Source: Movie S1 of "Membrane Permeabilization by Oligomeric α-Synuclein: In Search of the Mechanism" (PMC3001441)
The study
Alpha-synuclein is the neuronal protein that aggregates in Parkinson's disease. The authors add purified alpha-synuclein oligomers to artificial lipid membranes and use several biophysical assays to test how the two interact. No cells are involved.

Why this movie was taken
It follows individual giant unilamellar vesicles (GUVs) made of the negatively charged lipid POPG, in a buffer containing salt. Red is DOPE-Rhodamine, a labelled lipid that marks the vesicle membrane. Green is HPTS, a water-soluble dye loaded inside the vesicles. The quencher DPX (10 mM) is in the solution outside, so HPTS that meets DPX loses fluorescence, whichever of the two crosses the membrane. A 5 µM oligomer solution was injected at one end of the chamber (top of the image frames) and spread slowly through it, to a final concentration of about 1.5 µM. Single-panel confocal view, imaged continuously; frame interval not stated. Scale bar 10 µm.

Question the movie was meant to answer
What, if anything, happens to the dye signal inside each vesicle and to the vesicle's membrane and shape after oligomers are added, and over what time course?

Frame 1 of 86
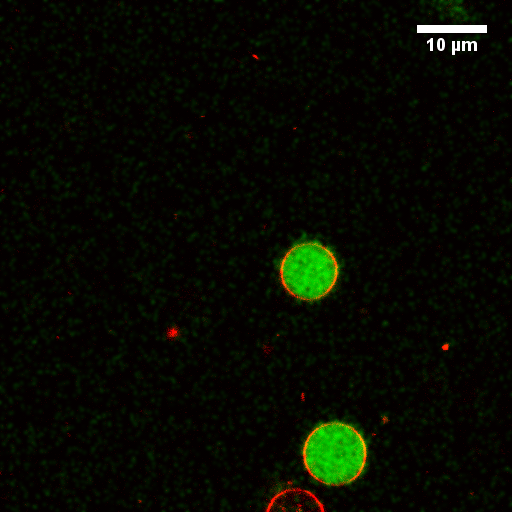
Each POPG vesicle is a sealed bag of lipid bilayer that keeps two solutions apart: HPTS inside, the quencher DPX outside. Both are charged and water-soluble, so an intact bilayer's oily core should hold them apart, and HPTS fluorescence in the lumen reports that the barrier is closed. POPG's negative headgroups offer the oligomers an electrostatic binding surface, which the salt in the buffer partly screens. The experiment asks whether bound oligomers breach this barrier. Small defects should let dye or quencher through while the vesicle stays whole, whereas rupture would destroy the rhodamine-labelled outline as well.

At present two vesicles, about 8 and 9 µm across, are sealed: HPTS fills each lumen evenly, the solution outside is nearly dark, and DOPE-Rhodamine marks a thin, continuous, round membrane without obvious lipid clusters. A third, cut off by the field edge, has a clear membrane but almost no HPTS signal. It may have loaded poorly or leaked earlier, and this frame cannot say whether oligomers were responsible. It does show that a membrane can look whole around a dark lumen. The scattered rhodamine specks are probably small vesicles or lipid fragments. Oligomers are unlabelled, so their arrival must be inferred; the vesicle nearer the injection side might meet them first.

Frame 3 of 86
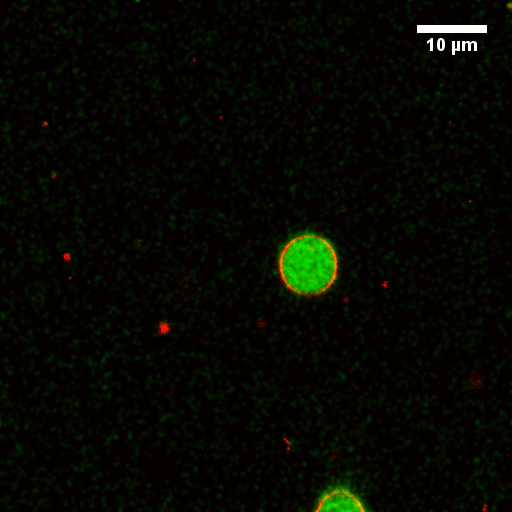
The vesicles are being carried, not breached. The lower HPTS-filled vesicle holds its place at first, then shifts about 10 µm away from the injection side, leaving only its cap in view. The neighbouring dark-lumen vesicle leaves the field at the same time, so its disappearance is better explained by transport than by rupture. The likely cause is a pulse of flow from the injection or a movement of the sample. The upper vesicle and a nearby lipid particle hardly move, perhaps because they were scanned before the motion reached them.

The upper vesicle's barrier still holds: its HPTS signal is undiminished and even, the surroundings stay dark, and DOPE-Rhodamine marks a continuous membrane. Its outline is slightly longer along the direction of flow, but motion during scanning could produce that, so it is not evidence of oligomer-driven deformation. The visible part of the lower vesicle also remains HPTS-bright. Oligomers may not have arrived yet, or may have bound without opening a detectable leak.

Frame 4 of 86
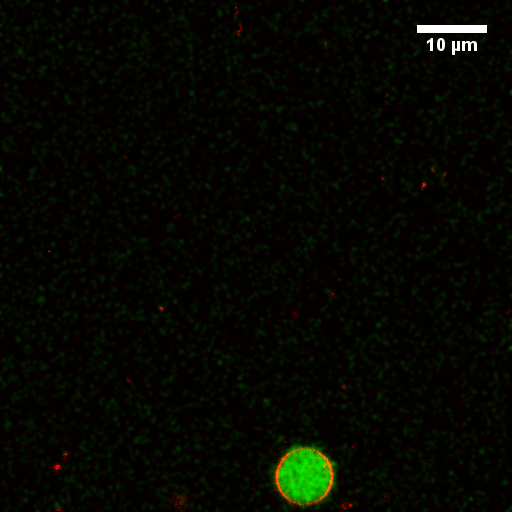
The flow has now caught the upper vesicle and is carrying it with its contents still sealed in. The single vesicle left in view is most likely the same one: it matches in diameter, about 8 µm, and lies about 30 µm further from the injection side. The lower vesicle, already at the field edge, has probably been swept out, and the lipid specks have changed position too, so bulk flow or sample movement explains this better than any action of the oligomers.

The bilayer survives the ride. HPTS still fills the lumen evenly and about as brightly as before, which means neither dye nor DPX has crossed in detectable amounts, and DOPE-Rhodamine marks an unbroken membrane. The vesicle is almost circular again, which supports reading its earlier elongation as a scanning effect or a brief flow strain. The same flow may be bringing oligomers, but nothing here shows that they have bound.

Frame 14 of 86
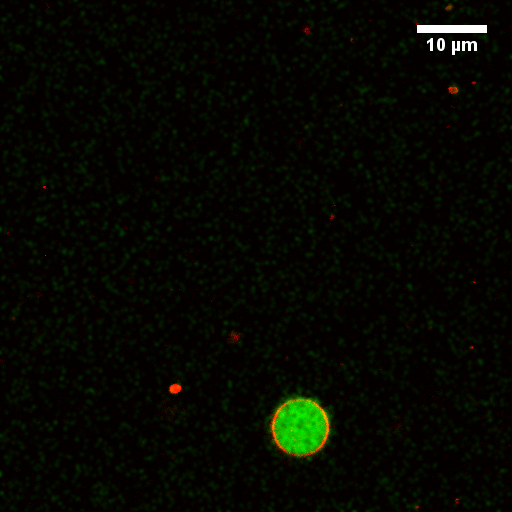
The vesicle stays sealed while the flow that carried it reverses. It drifts slowly and fairly steadily back toward the injection side, about 7 µm in ten frames, and several nearby rhodamine-rich lipid particles move the same way. This gentle return, after the earlier jump, suggests pressure or convection settling in the chamber after the injection; nothing points to oligomers acting on the membrane.

Across the drift, HPTS fills the lumen at about the same brightness, so there is no detectable dye loss or DPX entry. DOPE-Rhodamine still marks a thin, unbroken circle about 8 µm across, without budding or shrinkage. Small rhodamine specks come and go inside the lumen, probably trapped lipid fragments or tiny vesicles moving through the focal plane, so they are weak evidence for membrane remodelling.

Since the oligomers are unlabelled, two explanations remain: too few have reached this bilayer, or bound oligomers have not yet opened a pathway large enough for HPTS or DPX.

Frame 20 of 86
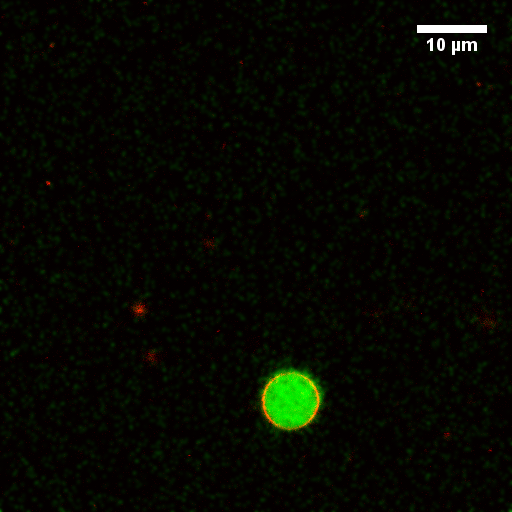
The vesicle shows no loss of dye; instead its HPTS brightens step by step, by about 15% over these six frames, the opposite of what bulk dye escape or DPX entry would produce. Intact bilayer cannot concentrate more dye inside, and the diameter stays near 7.8 µm, so the vesicle has not shrunk around its contents. A change of focus explains this poorly, because the DOPE-Rhodamine rim keeps its sharpness and its signal barely changes. One alternative is a small pH rise in the lumen: HPTS fluorescence also depends on pH near neutrality (PMC9032885), and protons or small ions could cross a bilayer that still holds back the dye. If HPTS was loaded densely enough to quench itself, losing a little would also brighten it. These are guesses, but the gain could be a first, indirect sign that the solution or the membrane is changing.

The slow drift toward the injection side continues, about 4 µm. DOPE-Rhodamine still traces an unbroken circle, and the lipid specks in the lumen appear and vanish within a frame or two, leaving no lasting bud or patch. If oligomers have begun to bind, they have not opened a path that darkens the lumen.

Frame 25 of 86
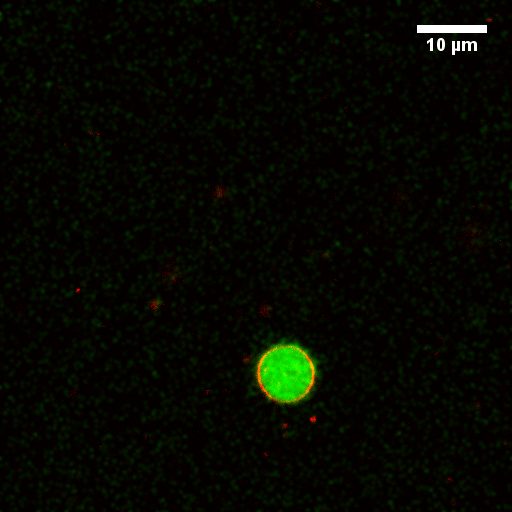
The bilayer still holds its contents. HPTS fills the lumen about as brightly as before, the diameter stays near 8 µm, and the vesicle keeps drifting toward the injection side by another 4 µm, at nearly the earlier pace.

The one local event is a brief encounter: a rhodamine-rich particle sits against the flank of the membrane for about two frames. By now that contact is gone, and a faint speck lies about 2 µm outside, possibly the same particle. The membrane there is again a smooth rim with no lasting patch or bud, so this looks like a passing lipid fragment rather than fusion or oligomer-driven budding. If the fragment is also POPG-rich, like-charge repulsion, only partly screened by salt, would discourage adhesion.

Small specks in the lumen keep changing place, consistent with trapped lipid. Any oligomers bound by now have caused no detectable leak.

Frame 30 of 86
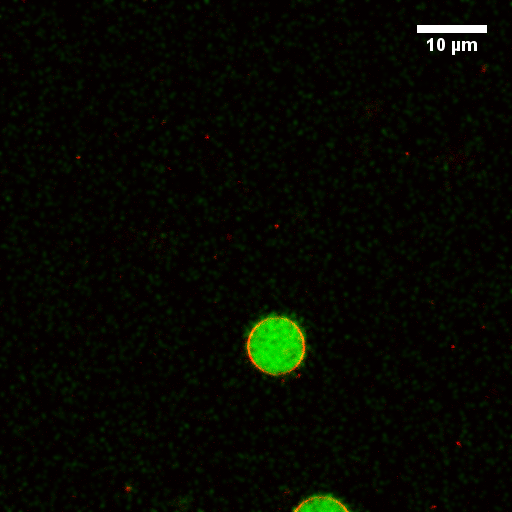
The drift brings a second sealed vesicle into view from the side away from the injection. Its cap appears about three frames in and keeps rising, with HPTS filling a continuous rhodamine rim. It is roughly 12% dimmer than the first vesicle is now, close to the level the first had before it brightened. It may be the lower vesicle swept out earlier, now carried back by the reversed flow, though a different one could look the same. Either way, a second bilayer is holding its dye, and it has not shared the first vesicle's gain.

The first vesicle moves about 4 µm further, faster in the last two frames, while staying round and near 8 µm across. Its HPTS slips by only 3–4%, too little to call leakage. A rhodamine-rich particle travels beside its flank for about three frames and is then gone, leaving the rim smooth, so there is again no sign of fusion or budding. Oligomers have probably not yet opened a path for the dye in either membrane, but binding without leakage remains possible.

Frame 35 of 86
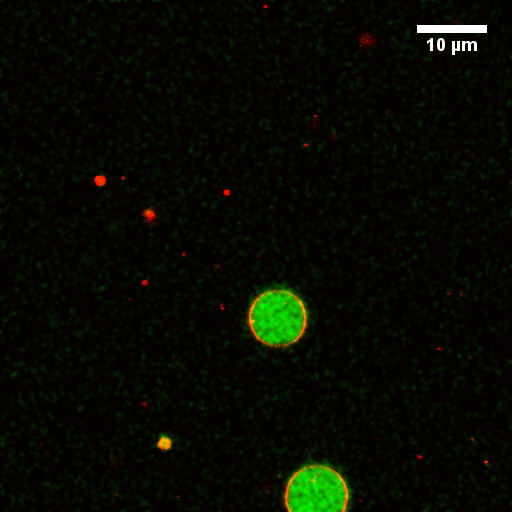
The first vesicle's HPTS is now falling, by about 10% over these five frames, while the second vesicle's holds steady. That brings the first back to the level it had before its earlier gain, so this may be a reversal of the brightening or the slow onset of leakage. A shared focus shift is a weak explanation, because the second vesicle does not dim and the first keeps a sharp rim and a diameter near 7.9 µm. Both membranes remain closed to any fast loss, and the chamber flow carries them another 4 µm or so toward the injection side.

More of the second vesicle is now visible. It is nearly 9 µm wide, which strengthens the case that it is the lower vesicle from the start. A 2 µm body carrying both DOPE-Rhodamine and HPTS also comes into focus, probably a small sealed vesicle. Nearby rhodamine-only particles may be lipid aggregates or empty vesicles, but nothing shows that oligomers made them.

A speck lingers at the first vesicle's inner face for about three frames, then is gone from there. The membrane stays round and continuous, without lasting remodelling.

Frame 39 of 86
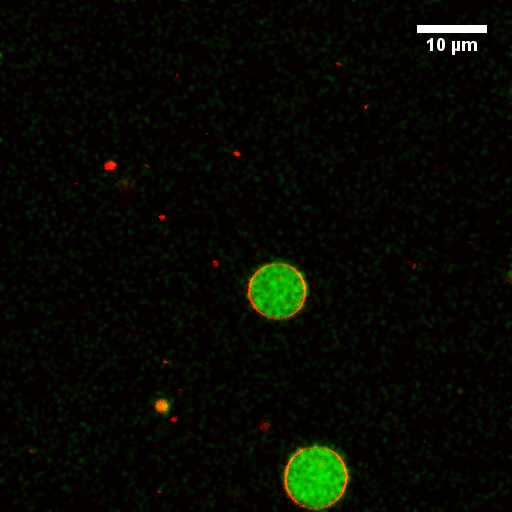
The first vesicle, nearer the injection side, is probably starting to lose its barrier. Its HPTS falls by a further 13% over these four frames and is now below every earlier level, so it is no longer just giving back its earlier gain. The second vesicle's HPTS holds nearly steady, which a shared focus shift or bleaching would not explain, although the vesicles could sit at different heights. If this is leakage, DPX entry or HPTS escape through small defects would explain it, and oligomers arriving there first would fit the order. The loss is still gradual.

The bilayer itself stays whole: DOPE-Rhodamine marks a continuous circle still about 8 µm across. The second vesicle is now entirely in view, round, sealed and about 9 µm wide. It drifts less than the first (about 2.7 versus 4 µm), so local flow is uneven. The small HPTS-containing body fades and then regains its signal, which indicates movement through focus, not leakage.

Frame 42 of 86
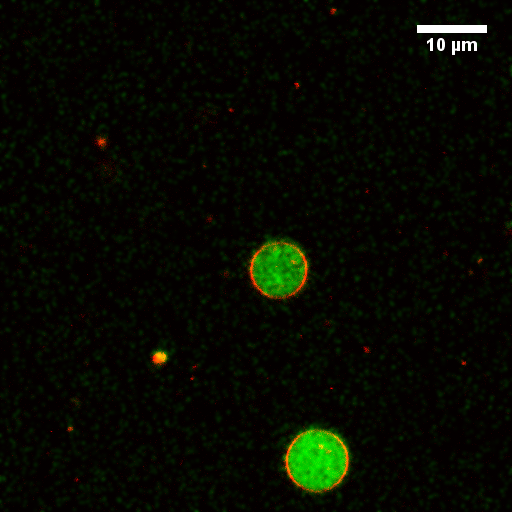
The first vesicle, nearer the injection side, is now very probably leaking. Its HPTS dims by another 15% over these three frames, to about three quarters of its starting level, while the second vesicle's brightens by about 7%. Bleaching should have dimmed both, and a focus shift fits poorly because each vesicle keeps a sharp rim and a constant diameter. The second vesicle's gain resembles the one the first showed before it began to dim, so it may be entering the same sequence later. What brightens the lumen is unknown; a pH change is one guess.

The first bilayer has become permeable without breaking: DOPE-Rhodamine still marks a continuous circle, with no shrinkage or budding. Gradual loss suggests small, few or short-lived defects, probably made by bound oligomers, rather than one large tear. The whole lumen fades together because small molecules mix across 8 µm in well under a second, so crossing the membrane is the slow step. DPX entry and HPTS escape would look alike here.

Rhodamine specks appear in both lumens, including the sealed one, so they do not mark leakage.

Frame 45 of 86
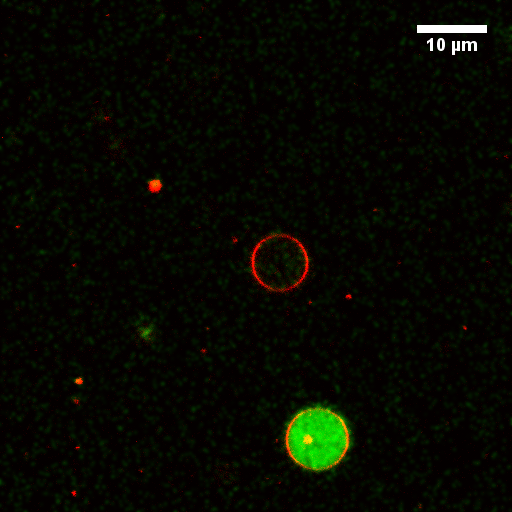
The first vesicle's permeability barrier has now failed while its bilayer stays in one piece. After the slow dimming, about four fifths of the remaining HPTS signal disappears in a single frame interval, and by the end only a few percent is left above the outside solution. DOPE-Rhodamine still marks an unbroken circle about 8 µm across, so the vesicle neither burst nor visibly shed membrane.

My earlier inference of small or few defects fits only the onset. The abrupt drop suggests that defects multiplied or widened, probably as bound oligomers accumulated, though a brief larger pore that resealed is possible. DPX entering from 10 mM outside could darken the lumen without all the dye leaving.

The second vesicle keeps its HPTS under the same illumination and is still brightening slightly, which argues against bleaching and shows that the two membranes are at different stages. The small HPTS-containing body blurs in both markers at the end, so it has probably left focus.

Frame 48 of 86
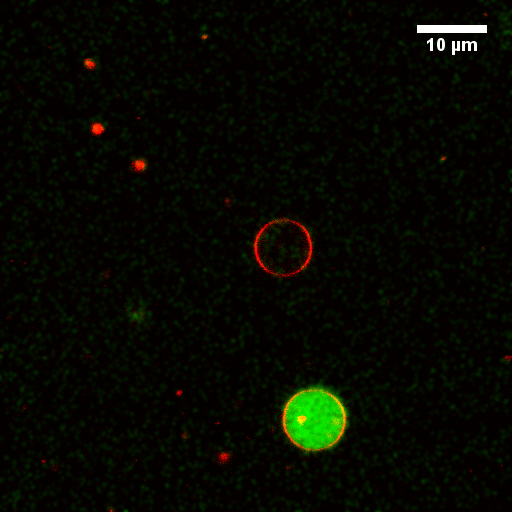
The first vesicle stays whole but nearly emptied of signal. Its faint residue, about 4% of the starting HPTS, shrinks to about 2% over these three frames, so some exchange probably continues after the abrupt loss and the defects may not have closed at once. In other work, iron-induced alpha-synuclein oligomers formed pores that stayed in planar bilayers (PMC3411845), but that preparation differs and the residue here is too faint to settle the point. DOPE-Rhodamine still marks a thin, round membrane about 8 µm across. Oligomers that dissolved the bilayer like a detergent should shrink or fragment it, so local defects fit better.

The second vesicle, about 9 µm wide and 25 µm away, keeps its HPTS bright and even, slightly above its level three frames ago. Oligomers could probably diffuse that far within tens of seconds, so arrival time alone may not explain a long lag; the two membranes may also differ in oligomer binding or in the chance of forming a defect.

Lipid specks shift within its lumen without leakage. A faint rhodamine strand near its flank lasts only one frame, too briefly to suggest tubulation. The slow drift continues.

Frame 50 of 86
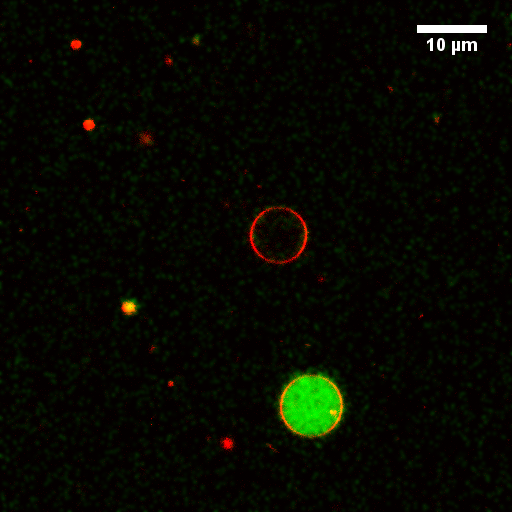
Sealed and leaked compartments still sit side by side in the same solution, and the small body of about 2 µm now proves to be one of the sealed ones. It had blurred away earlier, but its DOPE-Rhodamine and HPTS both return sharply within one frame. That confirms the earlier reading that it left focus, because dye lost to leakage or quenched by DPX would not come back. With so little volume for its membrane area, even one lasting defect should empty it quickly, so it has probably not acquired one. Its small area may also offer fewer sites for oligomers to open a defect, which would fit failure as a chance event for each membrane.

The second vesicle keeps its HPTS bright and even, while lipid specks move about in its lumen. The first stays dark inside a round, continuous membrane of unchanged diameter, with no sign of delayed breakup. All three drift about 1–2 µm toward the injection side.

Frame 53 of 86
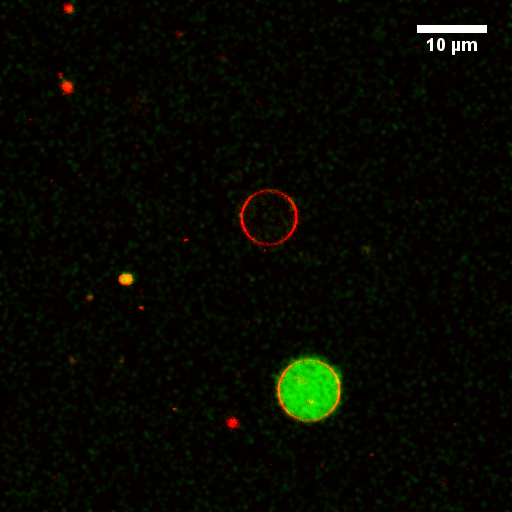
The second vesicle still holds its dye, well after its neighbour failed in the same solution. Its slow brightening has levelled off about 15% above where it was when it first came into view, and its HPTS stays even through these three frames. The first vesicle reached a similar plateau before it began to dim, so the same may follow here, but nothing yet shows leakage. The small body also keeps its HPTS, in focus, for three more frames, which strengthens the view that it is sealed. Oligomers have probably had time to reach all three by now, so the difference may lie in how much has bound, or in the chance of opening a defect.

Two rhodamine specks wander inside the second vesicle. One stays near the inner face for about three frames and is then gone from there, as expected of trapped lipid rather than a patch growing in the bilayer.

The leaked vesicle remains dark, round and about 8 µm across. Both large vesicles drift 2–3 µm, while smaller lipid bodies move 4–5 µm, so the flow is uneven across the chamber.

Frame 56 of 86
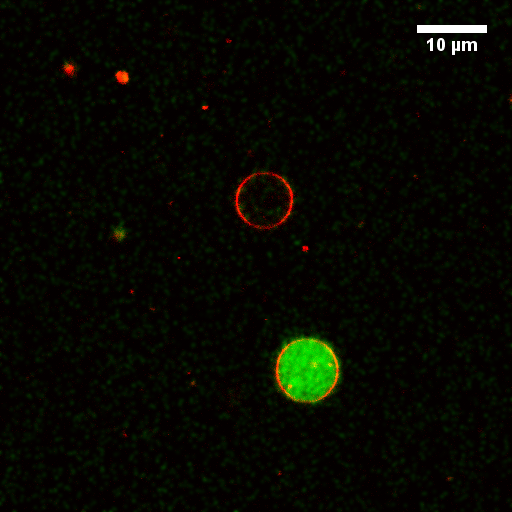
The second vesicle's HPTS has turned downward. After a steady plateau it drops about 7%, most of it in the first of these three frames, and stays at the lower level. Its DOPE-Rhodamine rim is as sharp and strong as before around an unchanged diameter of about 9 µm, so focus explains this poorly. The first vesicle's dimming also began as a small decline from a raised plateau, so this may be the start of a slow leak, although the lumen is still brighter than when the vesicle first appeared. If oligomers are bound, their defects are probably still few or short-lived.

More rhodamine specks are visible in this lumen, up to three at once, but they change place between frames. That fits trapped lipid moving through focus better than membrane being pulled inward.

The small body blurs and nearly vanishes in both markers, then partly returns with HPTS still present, so it has probably left focus again without leaking. The first vesicle stays dark, round and about 8 µm across: its barrier failure has still not progressed to visible breakup.

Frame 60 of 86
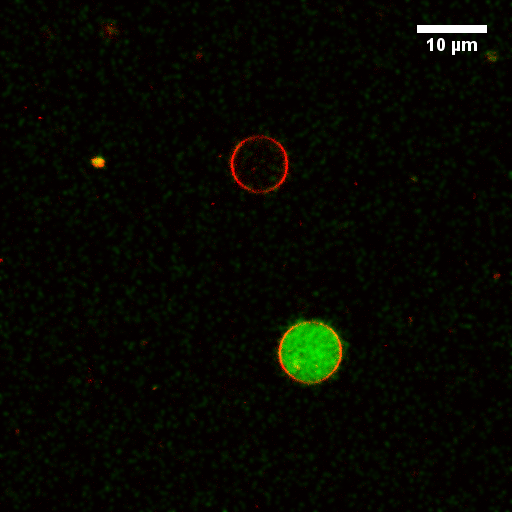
The second vesicle keeps dimming while its leaked neighbour stays dark. Its HPTS loses another 7% over these four frames, falling in every one, and is back to about the level at which it first came into view. The decline is therefore sustained, and it repeats the slow phase the first vesicle passed through before its abrupt loss. Its rim stays sharp and its diameter near 8.6 µm, so small or short-lived defects are a better explanation than focus, although part of the fall may only reverse the earlier brightening. Some seventeen frames after the first vesicle failed, this one has still not lost its barrier outright.

The small body returns sharply with both DOPE-Rhodamine and HPTS, again showing that it had only left focus. Another HPTS-containing body appears at the field's edge, so small sealed compartments probably survive elsewhere too.

The leaked vesicle stays round, continuous and about 8 µm across. It drifts about 5 µm against 2.6 µm for the second, but it already moved faster before leaking, so uneven flow explains this better than lost contents. Specks in the second lumen keep shifting without lasting remodelling.

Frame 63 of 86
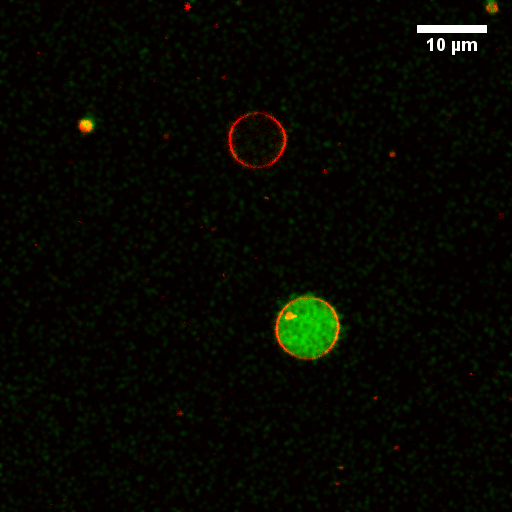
The second vesicle's slow loss continues: its HPTS is down another 6% and is now below the level at which it first appeared, as the first vesicle's was when its leak became clear. Leakage through small or short-lived defects is therefore the likeliest reading, though most of the dye signal remains. Its DOPE-Rhodamine rim is continuous and its diameter is still about 9 µm.

A compact rhodamine-rich particle inside it, probably one trapped lipid fragment, shifts about 4 µm over two frames, from one part of the lumen to near the inner face on the injection side. A patch rooted in the bilayer would be unlikely to cross the interior, so this does not suggest oligomer-driven budding.

The leaked vesicle stays dark, round and about 8 µm across; a particle passing close outside leaves its rim smooth. Both large vesicles now drift equally, about 3.4 µm, which supports uneven flow, not lost contents, as the cause of their earlier difference. The small body also keeps its HPTS, although it has drifted slightly nearer the injection side than the leaked vesicle, so late arrival of oligomers is a poor explanation for its survival.

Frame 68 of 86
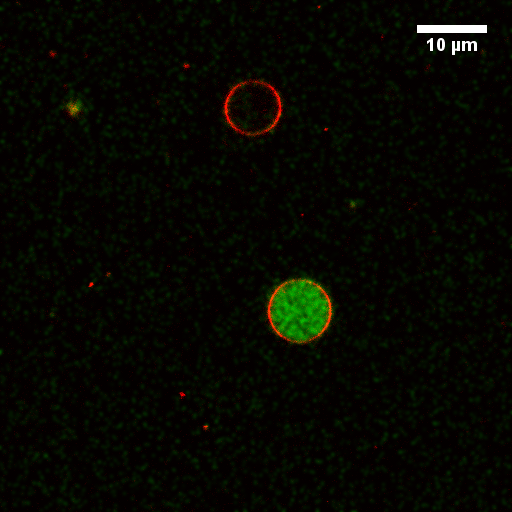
The second vesicle is leaking faster. Its HPTS falls by about a quarter over these five frames, against 6–7% in each of the last few intervals, and the membrane stands out more clearly against the dimming lumen. The small body blurs and partly returns with some HPTS, so the sample is still moving through focus. However, the second vesicle's rim stays sharp and close to 9 µm across, so focus does not explain the loss, and bleaching should not speed up under steady illumination.

This repeats, about 25 frames later, the opening phase seen in the first vesicle, which had dimmed by a similar amount just before it failed. A few small or short-lived defects, probably formed by bound oligomers, are letting DPX in, HPTS out, or both, and the acceleration suggests that they are becoming more numerous or lasting longer. No abrupt loss has followed yet.

The DOPE-Rhodamine outline remains continuous and round. The trapped lipid particle reaches the inner face, then fades away from it, leaving no patch or bud. The first vesicle stays dark and intact.

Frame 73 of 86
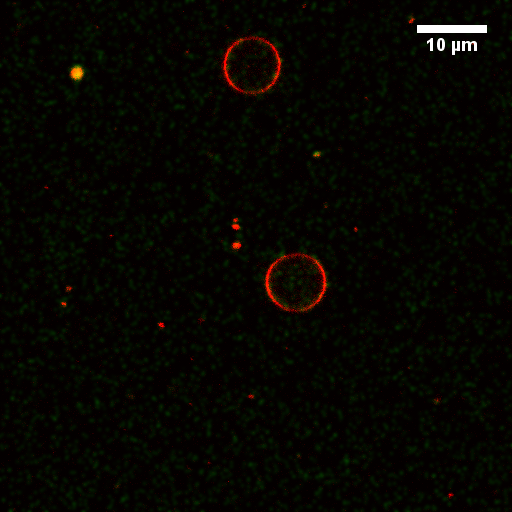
The second vesicle's barrier has now failed, repeating its neighbour's course about 26 frames later: slow dimming, then abrupt loss. One frame after the starting point, its HPTS is still fairly bright on the injection-facing side but falls by more than half over about 4.5 µm toward the far side, evenly from flank to flank; by the next, the whole lumen is nearly as dark as outside. Since small molecules should mix across 9 µm in a fraction of a second, this straight-edged step is probably the collapse caught mid-scan, not a lasting gradient from one pore. If so, much of the loss took only a small part of one frame. A faint residue then fades over the following frames, as in the first vesicle. DPX entry or HPTS escape could each produce it.

The failure comes within about 6 µm of where the first vesicle failed in the field, so both may have drifted into a similar oligomer concentration. The bilayer stays whole, with DOPE-Rhodamine round and continuous. Its outline ends nearer 8 µm, but an off-centre optical section could explain this; slight membrane loss is possible. Rhodamine particles appear outside its flank, of unknown origin.

The small body keeps both markers sharply, arguing against general bleaching or quenching. The first vesicle remains dark and intact.

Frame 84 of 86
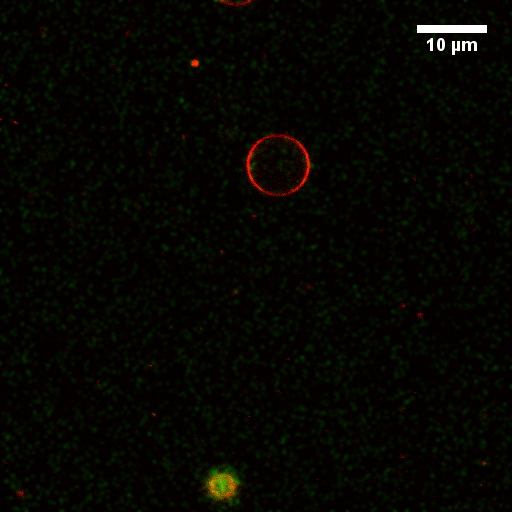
The second vesicle has settled into the same end state as the first: its permeability barrier is lost but its bilayer is intact. HPTS stays near the outside level through these eleven frames, while DOPE-Rhodamine traces a continuous, round membrane. Its diameter returns to about 8.5 µm, close to its value before the leak, so the smaller outline in the last note was mostly a sectioning or motion effect and not clear membrane loss. The oligomers' probable action is therefore local permeabilisation, without visible fragmentation. Whether the defects have since resealed cannot be read from an already dark lumen.

A third HPTS-bright body, about 4–5 µm across, drifts in from the side away from the injection and keeps its signal. Its blurred rim and HPTS halo suggest a sealed vesicle sectioned away from its equator, since DPX should quench leaked dye. Later oligomer arrival, or chance in defect opening, could explain its survival.

Flow carries the second vesicle about 17 µm toward the injection side; the small sealed body leaves the field and the first vesicle slides to its edge, by transport, not rupture.

